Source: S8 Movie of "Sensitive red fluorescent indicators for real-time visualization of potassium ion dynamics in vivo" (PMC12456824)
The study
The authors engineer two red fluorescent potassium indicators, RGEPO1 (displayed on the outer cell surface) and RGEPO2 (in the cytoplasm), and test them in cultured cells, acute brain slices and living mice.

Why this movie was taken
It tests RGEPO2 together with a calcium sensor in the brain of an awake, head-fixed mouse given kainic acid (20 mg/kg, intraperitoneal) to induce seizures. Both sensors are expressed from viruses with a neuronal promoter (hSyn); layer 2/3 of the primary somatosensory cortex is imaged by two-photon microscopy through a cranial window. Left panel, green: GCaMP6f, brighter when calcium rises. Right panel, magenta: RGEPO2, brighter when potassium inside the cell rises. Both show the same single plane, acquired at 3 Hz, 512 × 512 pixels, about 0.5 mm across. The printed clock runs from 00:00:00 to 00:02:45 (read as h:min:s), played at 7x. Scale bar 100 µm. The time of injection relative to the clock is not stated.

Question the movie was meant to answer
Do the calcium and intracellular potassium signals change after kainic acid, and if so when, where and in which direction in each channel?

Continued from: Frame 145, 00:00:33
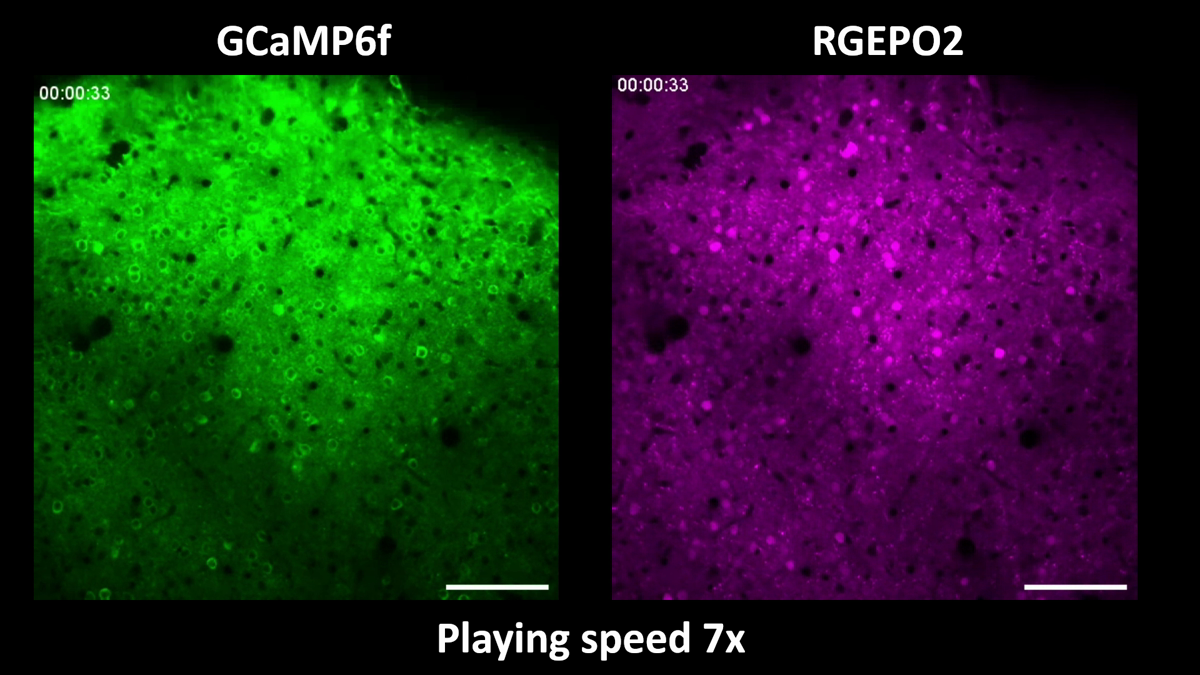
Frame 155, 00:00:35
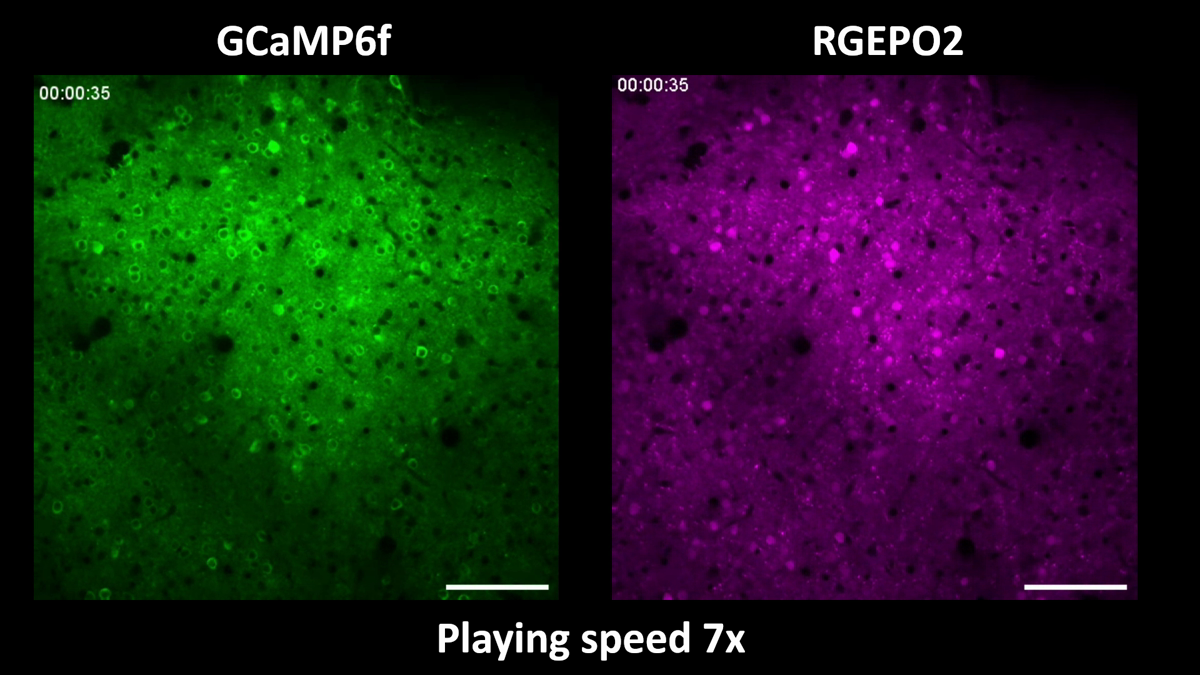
The calcium wave has largely finished crossing this field, and the neurons behind it are bringing calcium down. The saturated GCaMP6f band collapses mostly in an early, abrupt step, then neuropil dims more slowly. This suggests that entry stops suddenly while pumps, Na⁺/Ca²⁺ exchange and buffers remove the remainder, although GCaMP6f's own decay also shapes the slope. Calcium has not returned to its quiet starting level: neuropil stays hazy, many somata are clear rings, and tissue invaded first hardly changes. Persistent depolarization or slow clearance could each maintain this.

The remaining brightness now resembles RGEPO2's expression pattern, so it does not reveal a lingering focus. Near where the wave left, a soma with a filled nucleus also shines in RGEPO2, suggesting strong expression. The corner I called uninvaded is dark in RGEPO2 too, so poor signal there may hide the wave.

RGEPO2 falls a further 14% or so in the last-invaded tissue and about 6% where the wave entered, leaving the whole field roughly a third below its level before the wave. Potassium seems to have left neurons everywhere the calcium wave passed, and is still leaving.

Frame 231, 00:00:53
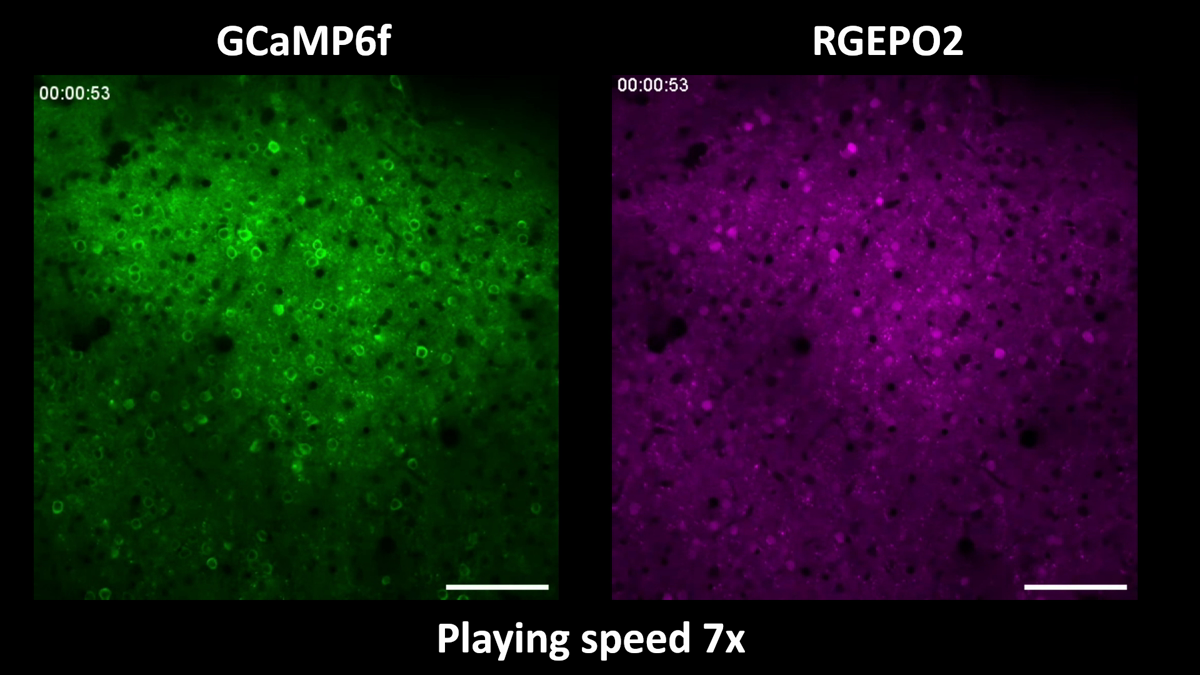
The neurons continue to lose potassium, more slowly than in the first seconds after the wave, while their calcium stays elevated. RGEPO2 dims across somata and neuropil from about two thirds of its level before the wave to about 55%, and the early difference between first- and last-invaded tissue disappears. Potassium leaving through open channels, faster than the Na⁺/K⁺-ATPase can recover it, would explain a fall that outlasts the calcium peak. In other work, neuronal potassium also falls during depolarizations around an infarct (PMC11178854).

GCaMP6f falls mainly in the last-invaded tissue until the mid-40s, then only slowly, leaving hazy neuropil and many ring-shaped somata. Calcium entry probably persists almost as fast as removal, as expected with lingering depolarization or impaired pumping.

Most vessels and labelled neurons hold their places, so movement is a poor explanation. Spreading depolarization acidifies neurons, and blood flow rises some 25 s after the acidification in rat cortex (PMC5430878); either could add to this slow dimming, so the size of the potassium loss remains uncertain.

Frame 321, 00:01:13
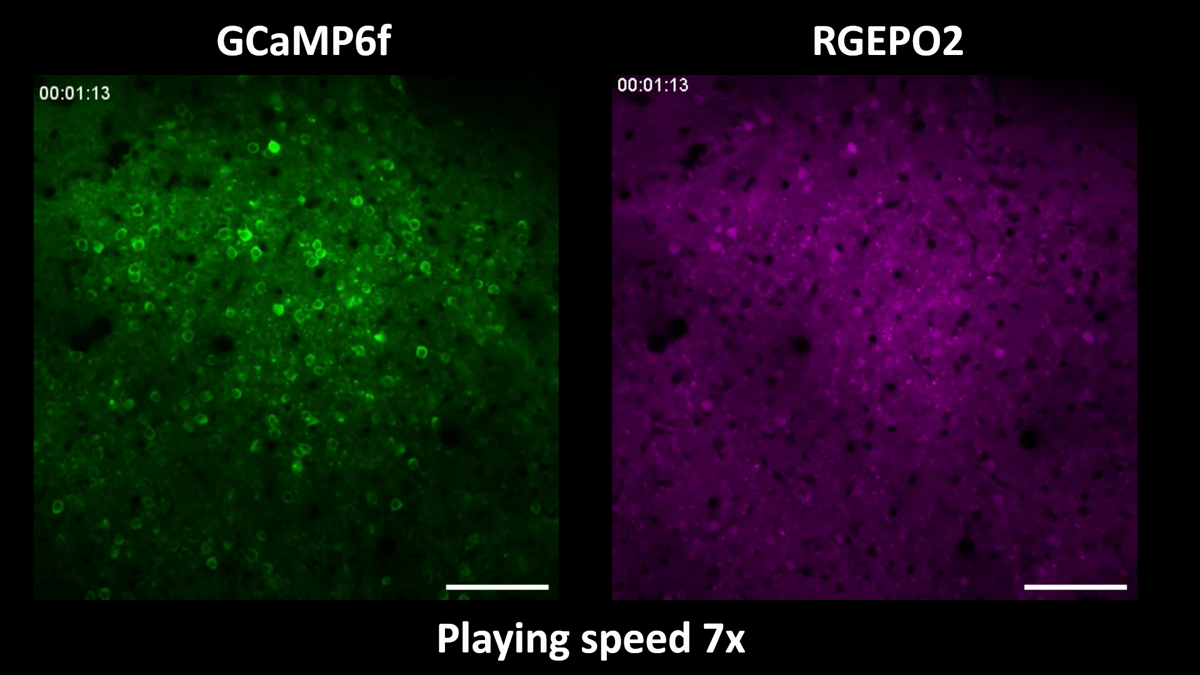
The neurons now separate by compartment: calcium drains from the neuropil while many somata keep most of theirs, and those somata go on losing potassium. GCaMP6f neuropil dims steadily, so ring-shaped somata stand out more sharply and one or two, including the strongly expressing one near the wave's exit, even brighten. Thin dendrites and axons probably clear calcium faster because they have more membrane per volume.

RGEPO2 fades in somata by about a fifth until many barely exceed their surroundings, while neuropil loses only about half as much. A brief plane shift near 63 s reverses, yet RGEPO2 does not recover. In the strongly expressing soma RGEPO2 falls while GCaMP6f rises, which depth drift or added blood absorption cannot produce; most other somata dim modestly in both channels, so the argument rests on few cells. The overall fall slows and is nearly flat by about 70 s at half the level before the wave, suggesting that efflux and Na⁺/K⁺-ATPase uptake are approaching balance. Acidification or swelling that dilutes the sensor could still contribute.

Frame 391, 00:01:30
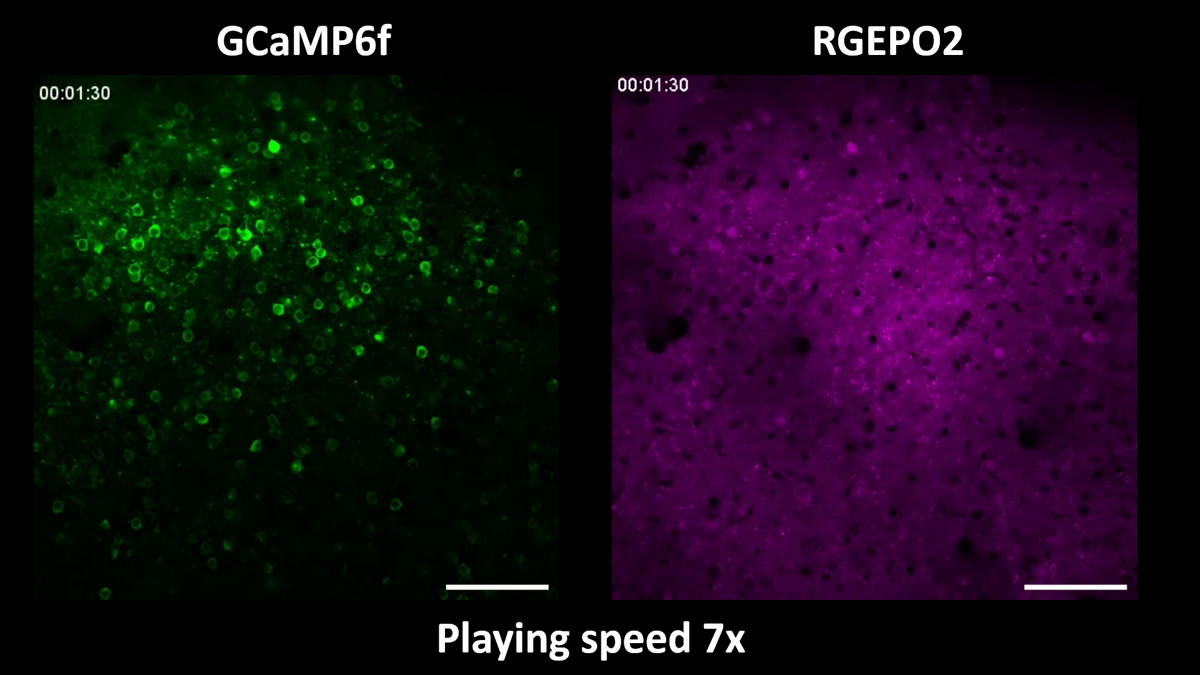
The cortex now appears to be recovering from the depolarization, with neurons clearing calcium region by region. GCaMP6f falls fastest in the neuropil of one flank and of the entry side. The dark territory then expands, leaving haze mainly along the opposite flank toward the wave's exit. This patch is not where RGEPO2 is densest, so expression alone does not explain it. Repolarization probably follows the order of invasion only in part: the wave reached both flanks at similar times, so the lag of one flank points to a local difference in pumping, blood supply or damage.

Fine calcium-bright puncta, probably dendrites or axonal swellings, stand out as the haze thins, then mostly fade. Somata clear last: many dim as rings by 90 s, while those near the remaining haze stay bright.

RGEPO2 stops falling at about 75-83 s and then turns upward, first where the wave entered. By 90 s that tissue has gained about 10%, while tissue near the exit has not yet risen. Recovery thus starts where calcium has been cleared, as expected if repolarization lets the Na⁺/K⁺-ATPase refill the cells, though pH or volume recovery could do the same. Vessels hold position, so movement is unlikely to explain it.

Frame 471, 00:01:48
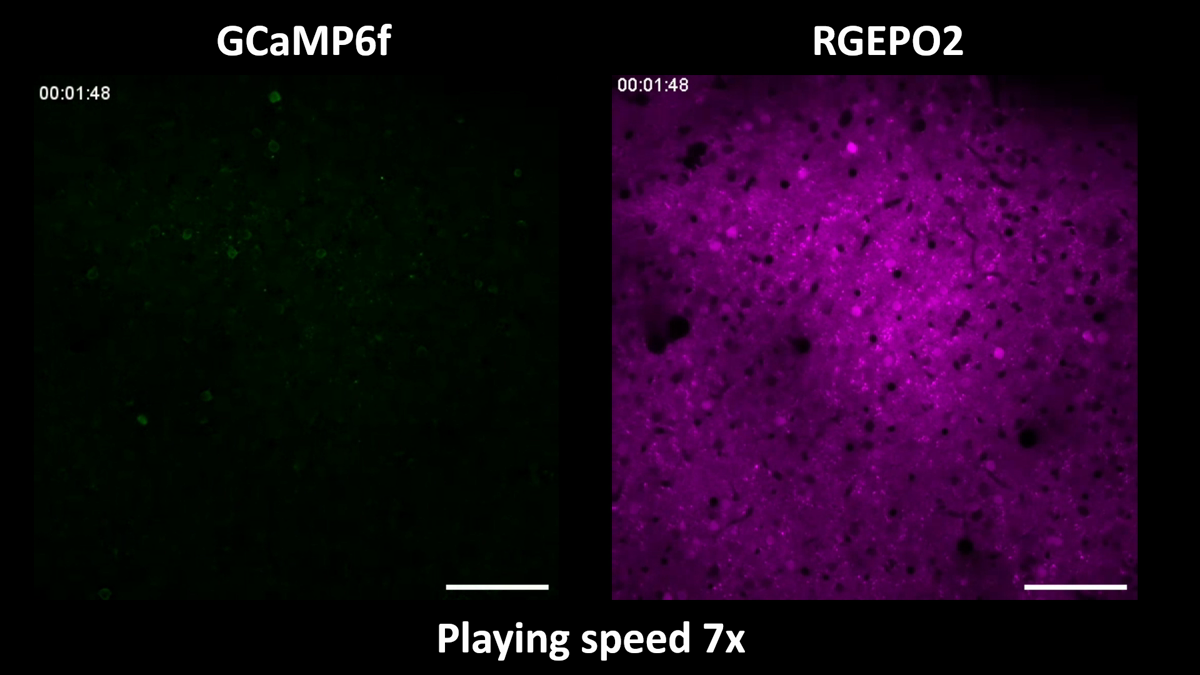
The neurons are now recovering both ions: calcium is cleared almost everywhere while internal potassium appears to be restored. GCaMP6f collapses mostly between 90 and 99 s. The haze near the wave's exit goes last. A few somata hold calcium several seconds longer, then fade too. The tissue ends darker than in its quiet opening state, suggesting that firing is suppressed, as in the depression that follows spreading depolarization in other work.

RGEPO2 brightens steadily through the whole interval, by about a third, and somata stand out again from the neuropil. The rise spreads: tissue near the wave's exit joins only at about 92-94 s, several seconds after the entry side, so potassium recovery runs roughly in the order of invasion. The strongly expressing soma near the exit loses GCaMP6f signal while gaining RGEPO2, with vessels in place, so movement cannot explain it. Once channels close, the Na⁺/K⁺-ATPase can probably outpace efflux and refill the cells. This reversal makes earlier potassium loss more convincing and bleaching an unlikely cause of that dimming, although pH or volume recovery could still contribute.

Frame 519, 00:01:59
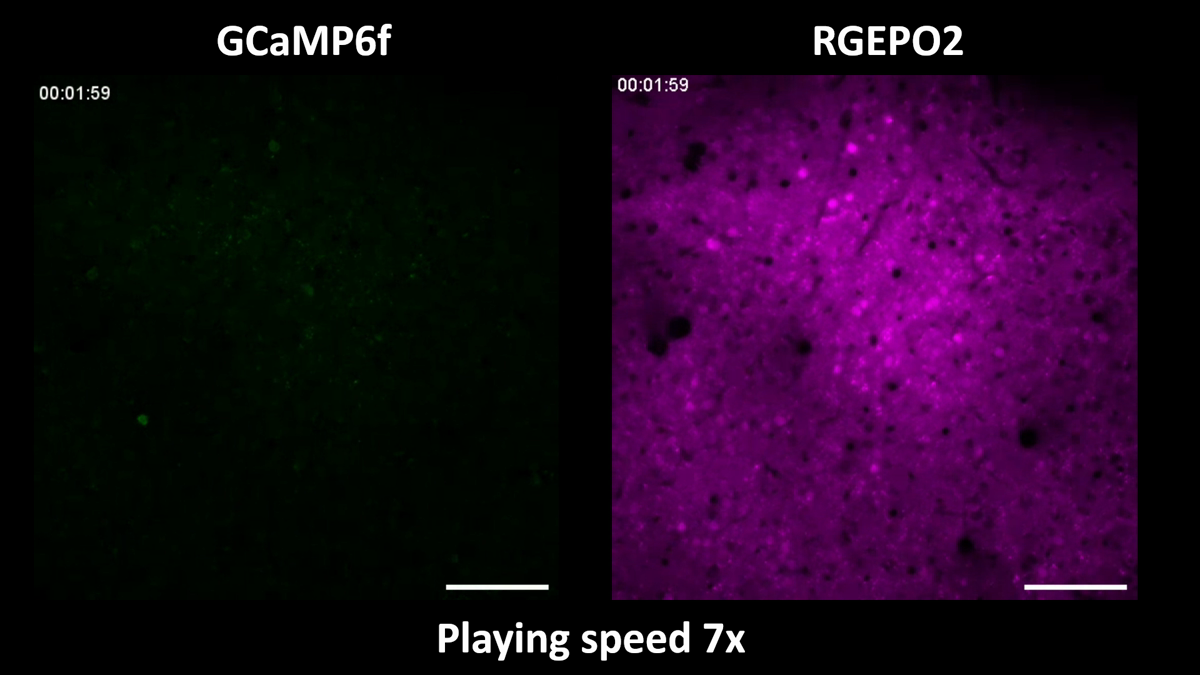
The neurons stay quiet with low calcium, while their recovery of internal potassium continues at a slower rate. GCaMP6f remains very low throughout. Several of the last calcium-loaded ring-shaped somata fade further between about 108 and 115 s, while the same cells keep their places in RGEPO2, so this is genuine clearance. One soma stays bright, perhaps because its calcium handling is impaired. No new calcium wave or synchronous firing appears, which fits depressed activity after the depolarization.

RGEPO2 gains another 7% in somata and neuropil by 118 s, at little more than half its earlier rate, and reaches about three quarters of its level before the wave. The Na⁺/K⁺-ATPase may be slowing as internal sodium falls, though pH or volume recovery could look similar.

From about 118.5 s the brain shifts in depth: many somata, puncta and small vessels are exchanged together, while the largest vessels persist. The newly conspicuous RGEPO2 somata are therefore different cells, not neurons suddenly gaining potassium, and brightness at this moment cannot be compared with that before.

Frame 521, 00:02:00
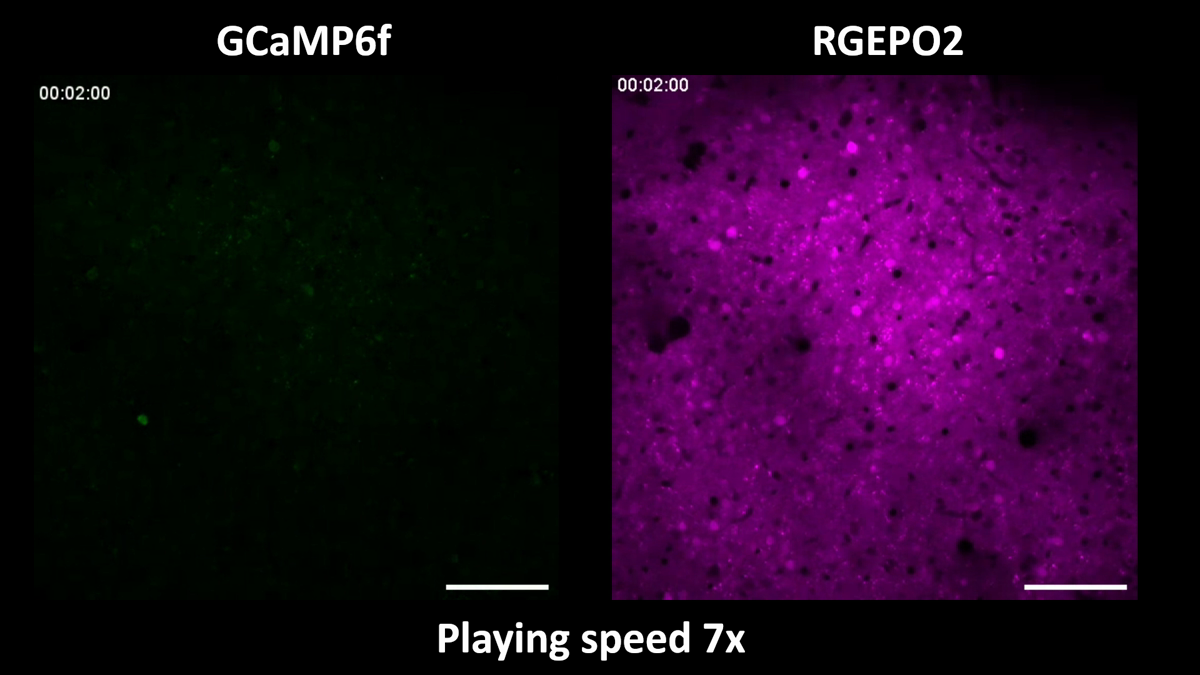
The neurons show no new ionic event in this half-second: calcium stays low, and the apparent turnover in RGEPO2 is the brain moving back in depth. Round RGEPO2-filled somata appear or fade together with dark capillary segments, while the largest vessels persist, and the arrangement that results is nearly the one seen before the shift at 118.5 s. Potassium pumping could not exchange capillaries, so the newly bright somata are neurons returning to the plane already loaded with sensor.

Fine RGEPO2 puncta also become sharper across the neuropil. Spreading depolarization can bead dendrites in other work, but puncta arriving with a plane change are more likely boutons, dendrite cross-sections or sensor aggregates coming into focus.

RGEPO2 is now a few percent brighter than just before the shift, about what its slow recovery would have added by this time, so the refilling seems to continue uninterrupted.

GCaMP6f shows no calcium wave or synchronous firing. Its few faint somata hardly change, and the signal is so dim that video compression may hide exchange of cells, so this channel cannot confirm the movement.

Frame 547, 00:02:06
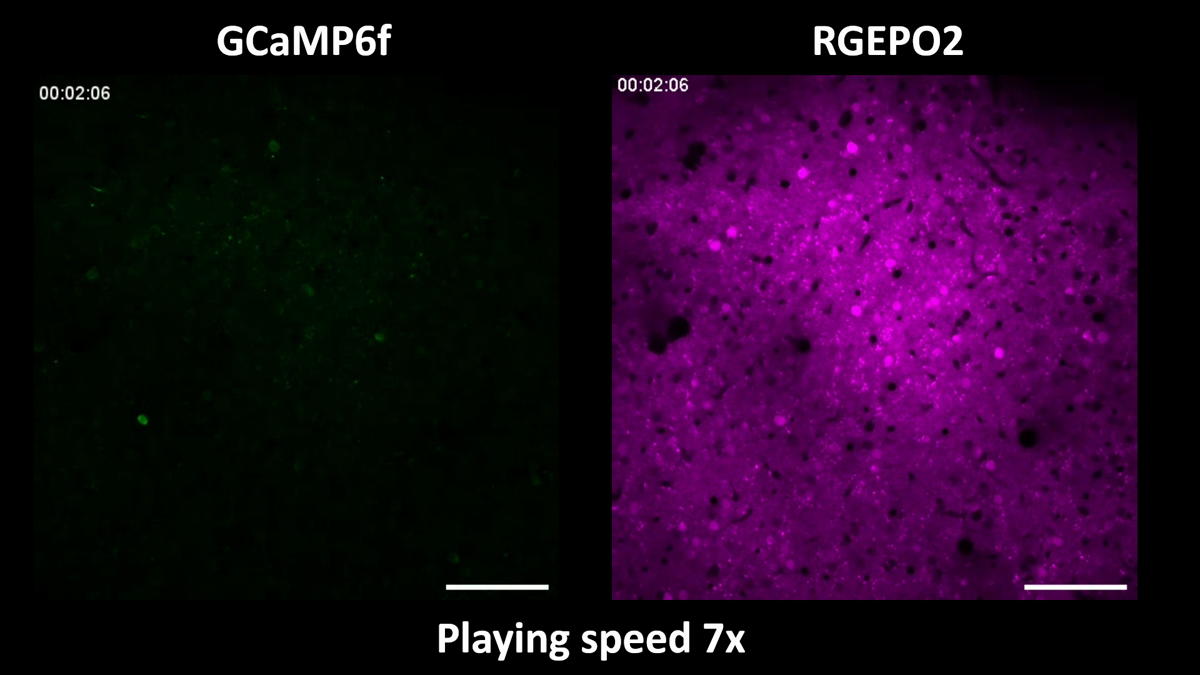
A few individual neurons now appear to be raising calcium again in a network that is otherwise still silent. One soma with little GCaMP6f signal at 120 s becomes distinct over several seconds, and a short process elsewhere lights up by about 125 s, with a few puncta nearby. Neuropil stays dark and the events are scattered, so this is neither a new wave nor synchronous firing. It could be the first sparse spiking as excitability returns after the depolarization, with kainic acid still driving receptors, although the rise could also be delayed calcium entry in stressed cells.

Movement is a weak explanation here: the plane is stable and close to the one seen before the brief shift, and RGEPO2-filled somata, puncta and capillaries hold their places.

RGEPO2 goes on rising slowly, by about 2% over these seconds. Internal potassium therefore still seems to be recovering, with pumping slightly ahead of leak, and these small calcium events have no resolvable potassium counterpart.

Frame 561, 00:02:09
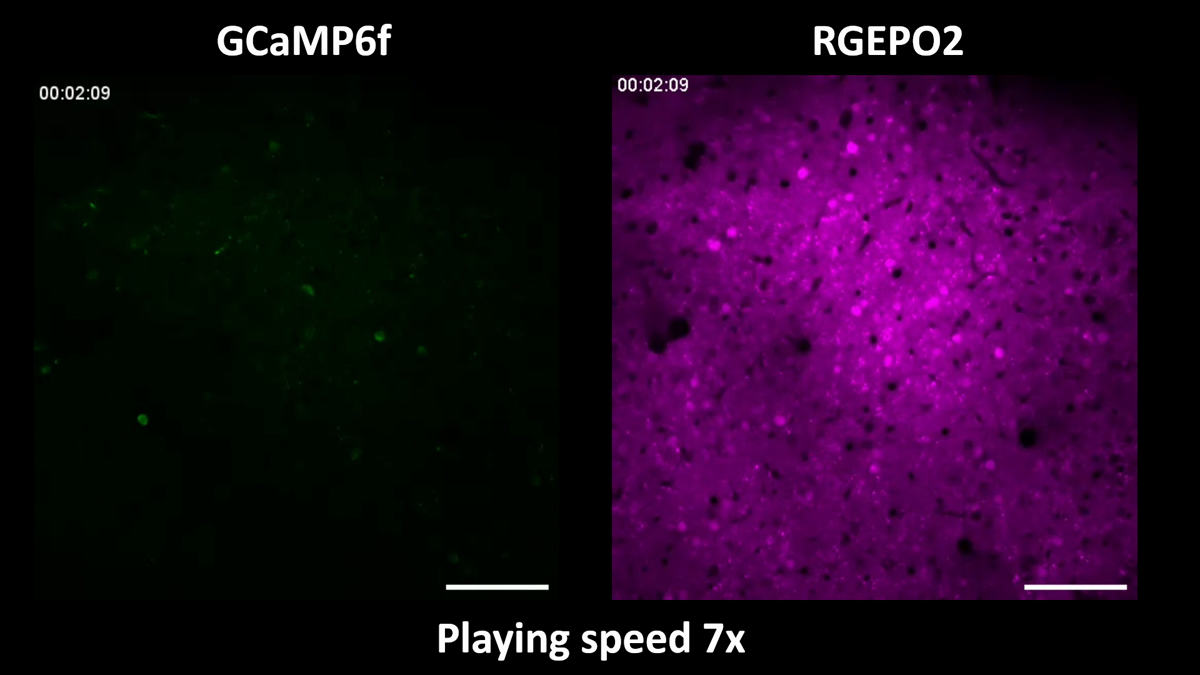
A few neurons and processes continue to raise calcium in an otherwise quiet cortex, but only some of this can be separated from new brain movement. A short process or bouton-like spot becomes bright in GCaMP6f by about 127 s, before the largest plane change, and stays bright, so it is the best candidate for real activity, probably sparse spiking as excitability returns. A soma near the centre becomes distinct at about 128 s, as the plane moves, and could be either newly active or newly in focus. The events remain scattered, with at most a faint neuropil haze and no advancing front.

The movement is clear in RGEPO2: around 128 s puncta blur, some filled somata fade and an oblique capillary lengthens, then by 129 s several of the same somata return. Large vessels hold their places. Neurons cannot lose and regain potassium together with a capillary's changing profile, so these rapid RGEPO2 changes are not efflux or uptake. Once the plane is back, RGEPO2 sits 1-2% higher than at 126 s, in line with the slow refilling, though a gain this small cannot be separated from residual drift.

